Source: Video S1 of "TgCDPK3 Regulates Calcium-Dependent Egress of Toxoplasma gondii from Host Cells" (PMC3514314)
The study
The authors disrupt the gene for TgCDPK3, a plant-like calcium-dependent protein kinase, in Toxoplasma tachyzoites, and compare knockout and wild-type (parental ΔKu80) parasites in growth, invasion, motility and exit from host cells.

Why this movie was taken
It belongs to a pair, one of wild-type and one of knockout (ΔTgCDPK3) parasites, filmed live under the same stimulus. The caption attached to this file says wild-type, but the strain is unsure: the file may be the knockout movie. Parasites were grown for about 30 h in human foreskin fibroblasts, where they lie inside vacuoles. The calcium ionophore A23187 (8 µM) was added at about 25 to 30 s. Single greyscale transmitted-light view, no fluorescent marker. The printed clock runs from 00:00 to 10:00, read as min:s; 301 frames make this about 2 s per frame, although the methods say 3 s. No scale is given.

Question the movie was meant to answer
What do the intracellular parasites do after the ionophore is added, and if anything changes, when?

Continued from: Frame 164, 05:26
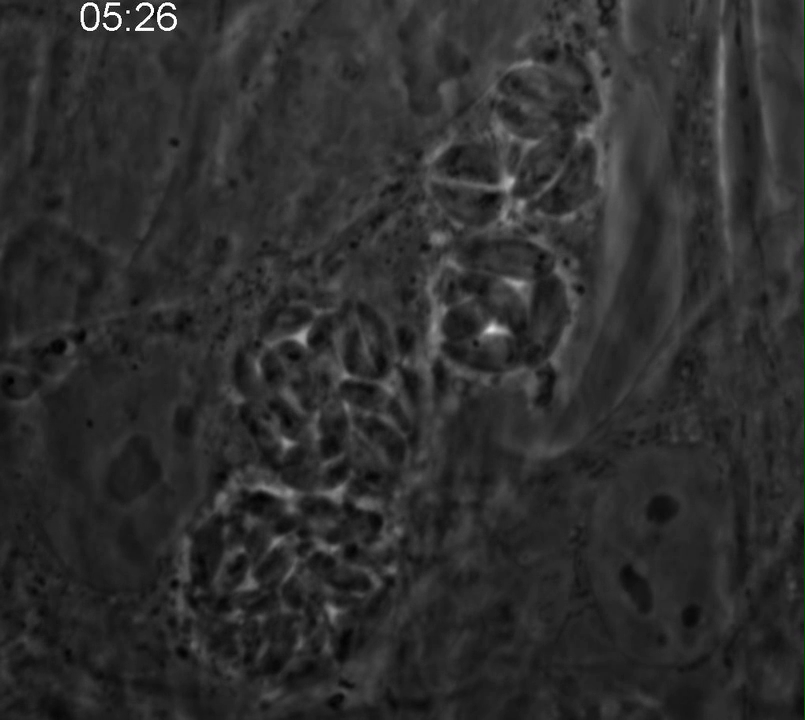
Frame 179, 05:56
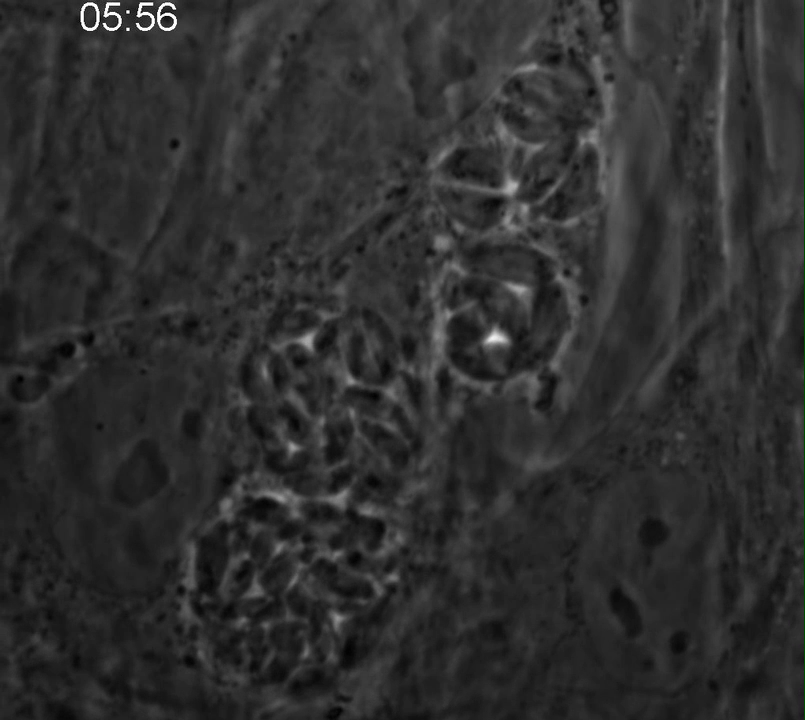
The tachyzoites still have not left about 5.5 minutes after the probable ionophore addition, but a neighbouring host cell is now moving. Below the fibre bundle, one fibroblast nucleus shifts steadily relative to the clones, and its three large nucleoli travel together, which neither focus change nor whole-field drift explains. A23187 should raise host calcium too, so myosin-driven contraction of that fibroblast may be pulling its nucleus. Ordinary nuclear movement is possible, though this seems fast for it. If contraction is the cause, the drug has reached this host cell and poor delivery becomes a less likely reason for the parasites' inactivity.

The parasites themselves keep their neighbours and bright junctions, including the pair in the middle clone. A brief focus change at 05:46 shows the lowest clone with a smooth, continuous rim, supporting my reading that its grainy border was focus rather than leakage. Calcium-triggered exit therefore still looks delayed, as expected without TgCDPK3, but the strain remains unproven.

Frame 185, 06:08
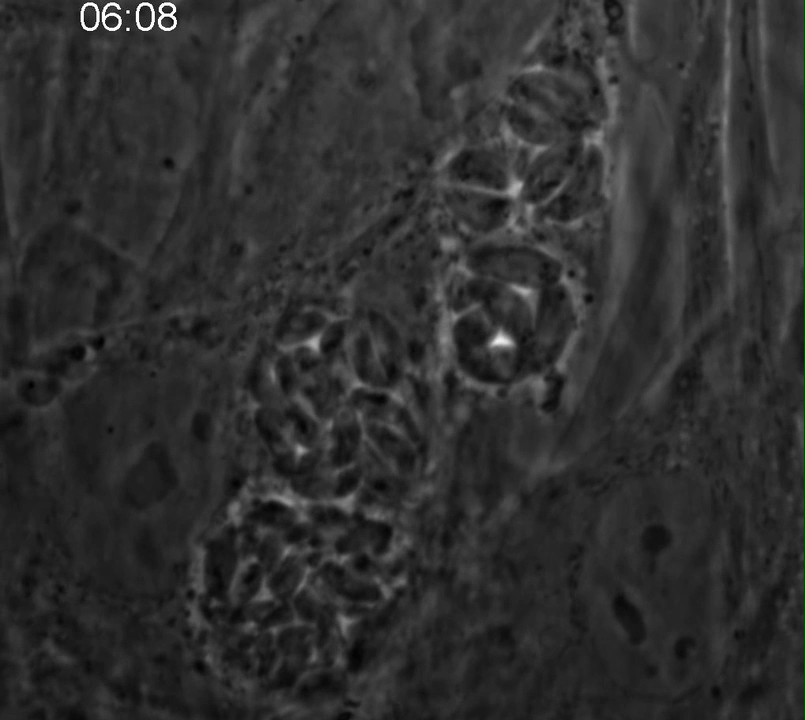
The host fibroblasts are probably drawing the clones along: over these 12 s the far-side host nucleus, the granules around it and the lowest clone move together toward the fibre bundle about twice as far as the bundle itself. A drifting stage would move everything equally, so the cell layer is shortening between them. The fibroblast nucleus below the bundle also keeps moving, its three nucleoli travelling as one, but partly along the bundle and no longer in the direction it took before 05:56. Calcium-driven myosin contraction remains the likely cause, which would mean the drug has reached the host.

The tachyzoites are still inside their vacuoles about 340 s after the probable ionophore addition, with no gliding or exit that can be followed. The middle and lowest clones keep their packing and bright junctions as they are carried. One curved parasite along the edge of the large vacuole beside the fibre bundle becomes better outlined without changing place, which is probably a slight focus shift. Exit still looks stalled, and the strain question stays open.

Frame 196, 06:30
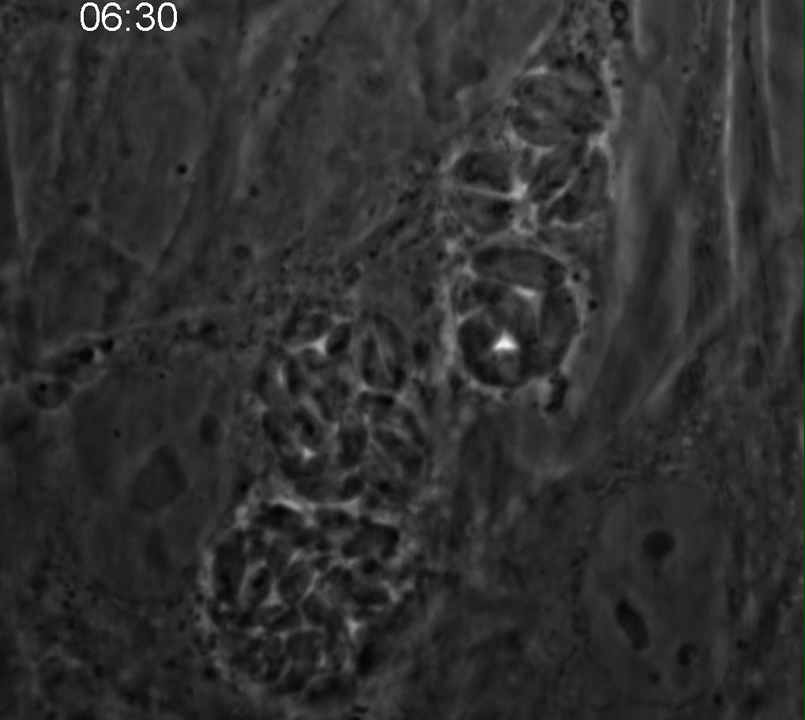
The host fibroblasts are probably still contracting around parasites that remain enclosed about six minutes after the probable ionophore addition. Host granules and the nucleus on the side away from the fibre bundle move toward the bundle about twice as far as the bundle moves, and the middle and lowest clones travel with them. The fibroblast nucleus below the bundle moves almost as far, but mostly in another direction, along the bundle and away from the clones nearest it, so different parts of the layer are being pulled different ways. Calcium-driven myosin contraction is a likely cause and makes failed drug delivery less likely, though spontaneous tension is possible.

The clones are carried along passively. In the middle and lowest clones, parasites keep their neighbours and bright junctions, and none glides or spills out; slight outline changes near the fibre bundle are probably focus. If host calcium has indeed risen, the lack of exit more likely reflects a response of the parasites' own that began and then stalled, as expected without TgCDPK3, but this does not identify the strain.

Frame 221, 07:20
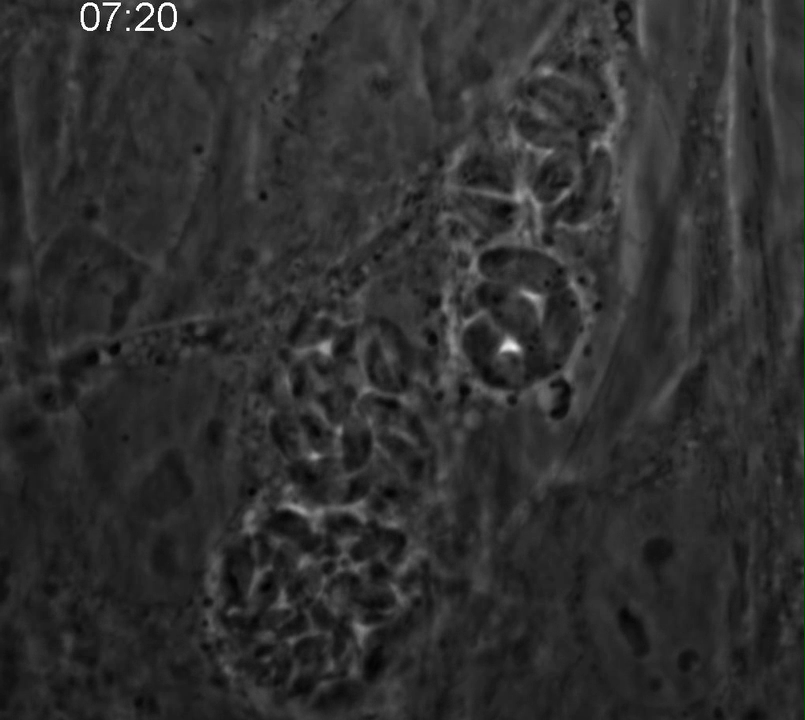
The tachyzoites are still held in their vacuoles almost seven minutes after the probable ionophore addition, with no sustained gliding or exit. In the middle and lowest clones, the bright junctions move only a little and together, so the parasites are being carried with the host rather than pushing past one another. Near the fibre bundle, one long profile gradually gives way to a rounder one, and small profiles emerge in the centre of the lowest clone. A host nuclear outline fades and cytoplasmic granules sharpen over the same period, so focus is the likelier cause, though one parasite tilting near the bundle is possible.

The host layer keeps shifting: the nucleus opposite the bundle edges toward it with the clones, while the nucleus below the bundle barely follows that way. Host contraction may therefore be continuing, but more slowly. The vacuoles withstand this mild strain without visible rupture, so host tension alone does not release the parasites. Their own calcium response still appears weak or slow, with strain unresolved.

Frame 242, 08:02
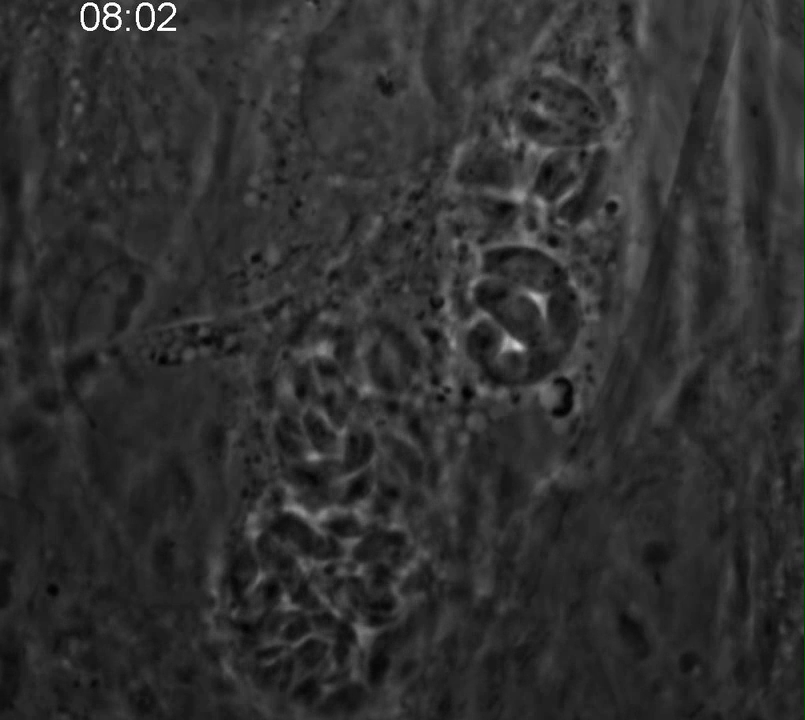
The tachyzoites remain quiescent in their vacuoles about 7.5 minutes after the probable ionophore addition. Focus stays nearly constant to 07:56, and over those 36 s the large round vacuole beside the fibre bundle keeps the same curved parasites around its two bright junctions, while the paired parasites in the clone next to it stay side by side. That is ample time for gliding to carry a tachyzoite several body lengths, so sustained motor activity is unlikely in those that can be followed.

The new curved profiles at 08:02 appear as host granules sharpen and fibres change throughout the field. The two junctions stay put, so this is a focus jump rather than parasites coiling.

The host nucleoli and clones now barely shift relative to one another, so the suspected fibroblast contraction has probably slowed almost to a stop. Vacuoles remain grossly intact, and the longer delay still fits loss of TgCDPK3 better than prompt wild-type exit, without proving it.

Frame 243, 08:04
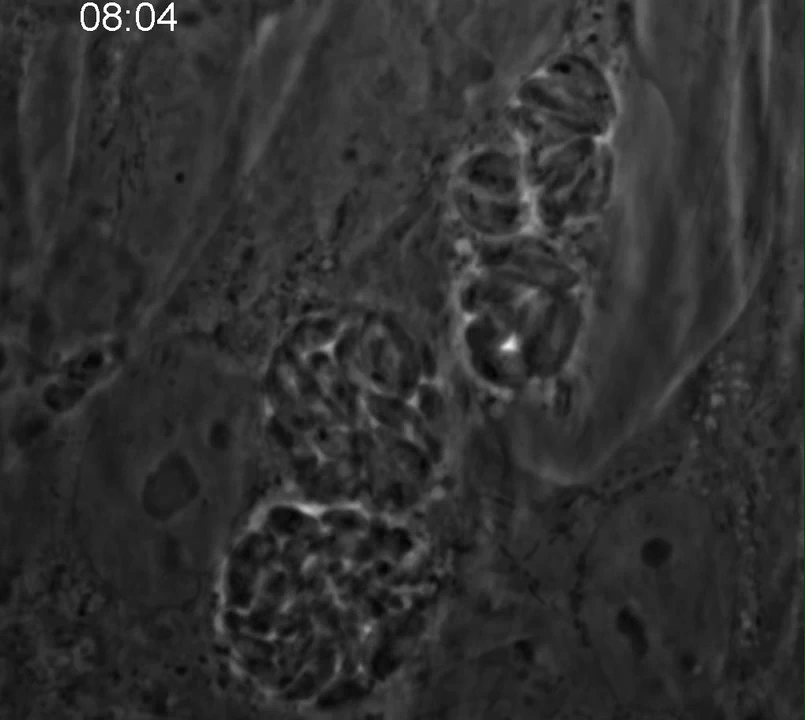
The tachyzoites are still enclosed in their vacuoles about 7.6 minutes after the probable ionophore addition, and no clone has opened. Almost every parasite outline changes within these two seconds, but host nucleoli and a broad fibroblast edge beside the fibre bundle sharpen at the same moment, so the focal plane has jumped to another layer. In the large vacuole next to the bundle, the coiled profiles give way to straighter parasites while the lower bright junction stays in place and the upper one only dims. This supports my 08:02 reading that the parasites were not coiling.

The new layer is a useful check on containment: the middle and lowest clones appear as compact, rounded groups packed with small parasites, and none can be seen loose in the nearby host cytoplasm. Gross vacuole rupture therefore remains unlikely, although a perforated membrane or brief twisting during the jump could be missed. The stalled exit, and the doubt over strain, are unchanged.

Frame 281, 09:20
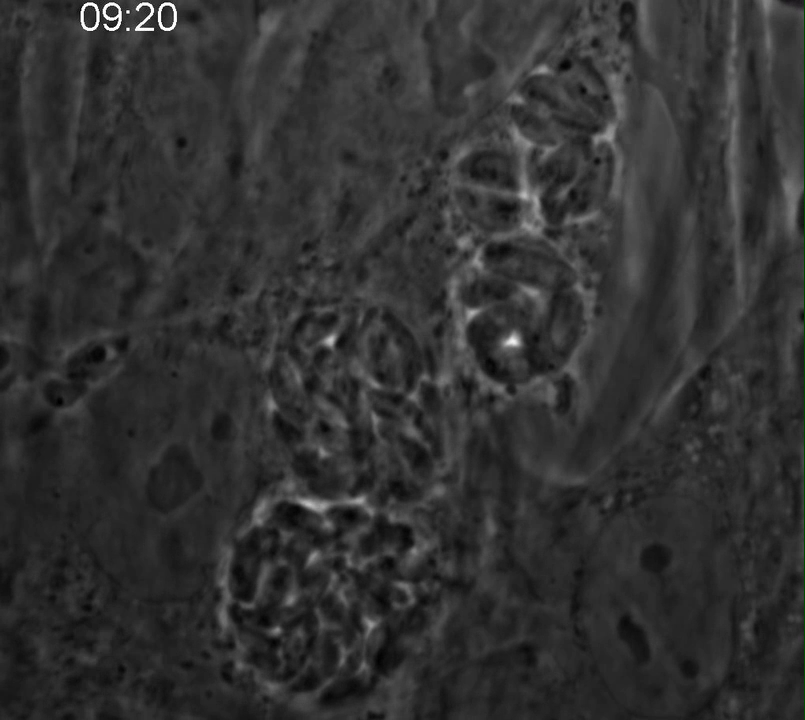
The tachyzoites remain quiescent in their vacuoles almost nine minutes after the probable ionophore addition, with no sustained gliding or exit. In the middle clone, the oval parasite group keeps its place beside the same bright junctions, and the lowest clone holds its crowded packing behind a largely continuous rim. Curved profiles return gradually to the large vacuole beside the fibre bundle, around a bright junction that barely moves. They resemble those at 08:02, and a host nuclear outline sharpens as they return, so slow focus drift explains them better than renewed coiling.

The host nucleus opposite the bundle and the middle clone shift only slightly, so any remaining fibroblast contraction is weak. If the drug did reach these cells, the parasites are probably failing to turn raised calcium into enough secretion and motor force to leave. This longer failure favours TgCDPK3 loss over a typical wild-type response, but strain and drug delivery remain unverified.

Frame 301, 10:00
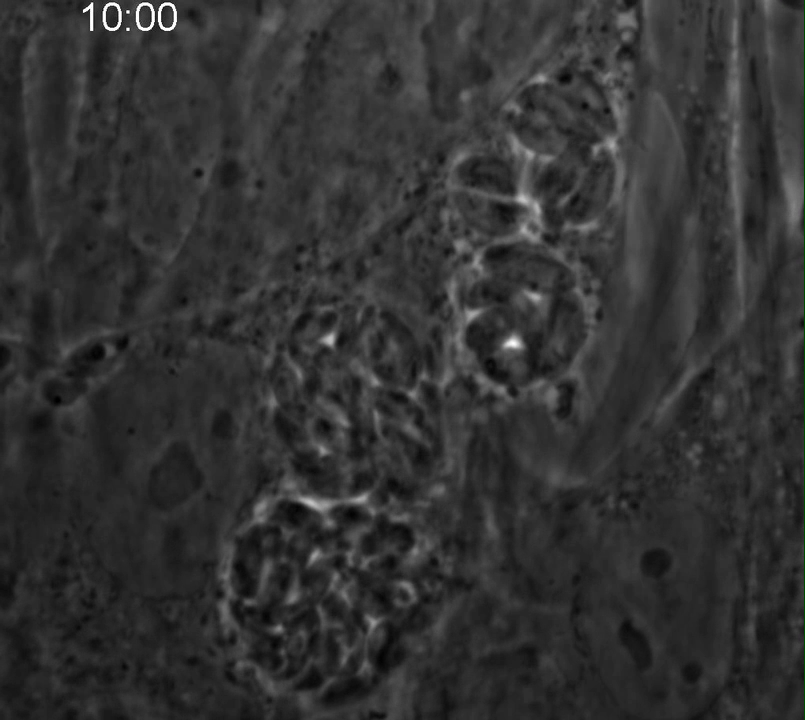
The tachyzoites end the recording still enclosed in their vacuoles, about nine and a half minutes after the probable ionophore addition, with no exit seen in any clone. Over these last 40 s, the curved parasites in the large vacuole beside the fibre bundle stay around the same bright junction, and the oval group in the middle clone and the crowded lowest clone keep their neighbours. Parasite outlines nearest the bundle soften gradually while a host nuclear outline emerges opposite and cytoplasmic granules sharpen, so this is probably focus drift, not twisting or vacuole breakdown.

The host nucleoli creep only slightly, so the suspected fibroblast contraction has nearly ended. Across the movie the parasites were not inert: they changed shape or packing mainly in the second minute and one twitched at about 03:42, yet sustained gliding and gross vacuole rupture never followed. That points to a signal that was sensed but not carried through to exit, and it fits TgCDPK3 loss better than the wild-type label. Strain, calcium and parasite viability cannot be verified here, and later exit remains possible.

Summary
Toxoplasma tachyzoites multiply inside host vacuoles. In other work, rising parasite calcium triggers microneme secretion, which helps breach the vacuole, and activates the actin-myosin gliding motor. A23187 imposes that rise, so this movie tests the steps downstream. Before the drug (00:00 to 00:26) the parasites lay packed in rounded vacuoles. The whole field dimmed from 00:28, probably as ionophore was added. The parasites then responded in place: from about 00:50 beside the fibre bundle, and most strongly from 01:16 to 01:54 there and in the middle clone, they became broad, sharply outlined and closely pressed, changing about three times as much as the host nuclei and fibres. At 04:10 a layer like the starting one showed the clones still packed differently. Apart from one twitch in the middle clone at about 03:42, the parasites were then quiet, and most later outline changes were focus. From about 05:26 the host layer shifted unevenly, probably by fibroblast contraction, slowing by about 08:00, and carried the clones along intact. No exit, sustained gliding or gross vacuole rupture occurred by 10:00. The likely state is a calcium signal that is sensed but not converted into exit, though calcium was not measured.

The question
After ionophore addition the parasites changed shape or packing inside their vacuoles, mainly 50 to 90 s later, then stayed there to the end. The movie answers clearly that no mass exit occurred by 10:00, as the compact clones at 01:12, 04:06, 06:30 and 10:00 show. It answers the timing of the response fairly well and the timing of exit not at all, because any exit lies beyond the recording. In the paired movie, labelled knockout, parasites start leaving at about 01:26, as wild type should: more than 95% of wild-type vacuoles are lysed within two minutes (PMC3510250). Another movie of the paper labelled knockout shows parasites held to about 10:00 after a similar early change, like this one. The two paired labels are therefore probably swapped and this file is probably ΔTgCDPK3. Behaviour alone cannot prove that; genotyping or the original records would.

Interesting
The parasites respond on the schedule of exit without exiting. TgCDPK3 mutants are known to extrude the conoid on time after ionophore yet leave late (PMC4063958), so sensing and escape may separate here. I am fairly sure of the change, less sure whether it is conoid extrusion, twisting, swelling or a vacuole tilting; test with labelled conoids, a calcium reporter and fast three-dimensional imaging.

The host layer tightens while the parasites stay still. The nucleoli of the two host nuclei flanking the clones end about 7% closer together than at the start, all of it after 05:26. Calcium-driven myosin contraction could explain this. I am moderately sure of the movement, less of the cause; image fibroblasts with a calcium reporter, with and without A23187 or a myosin inhibitor.

The vacuoles stay intact as the host shifts. Tension of this size may be too weak to release parasites without their own secretion and motility. I am fairly sure there was no gross rupture, but not that the membrane was unperforated; test with a fluorescent protein secreted into the vacuole.

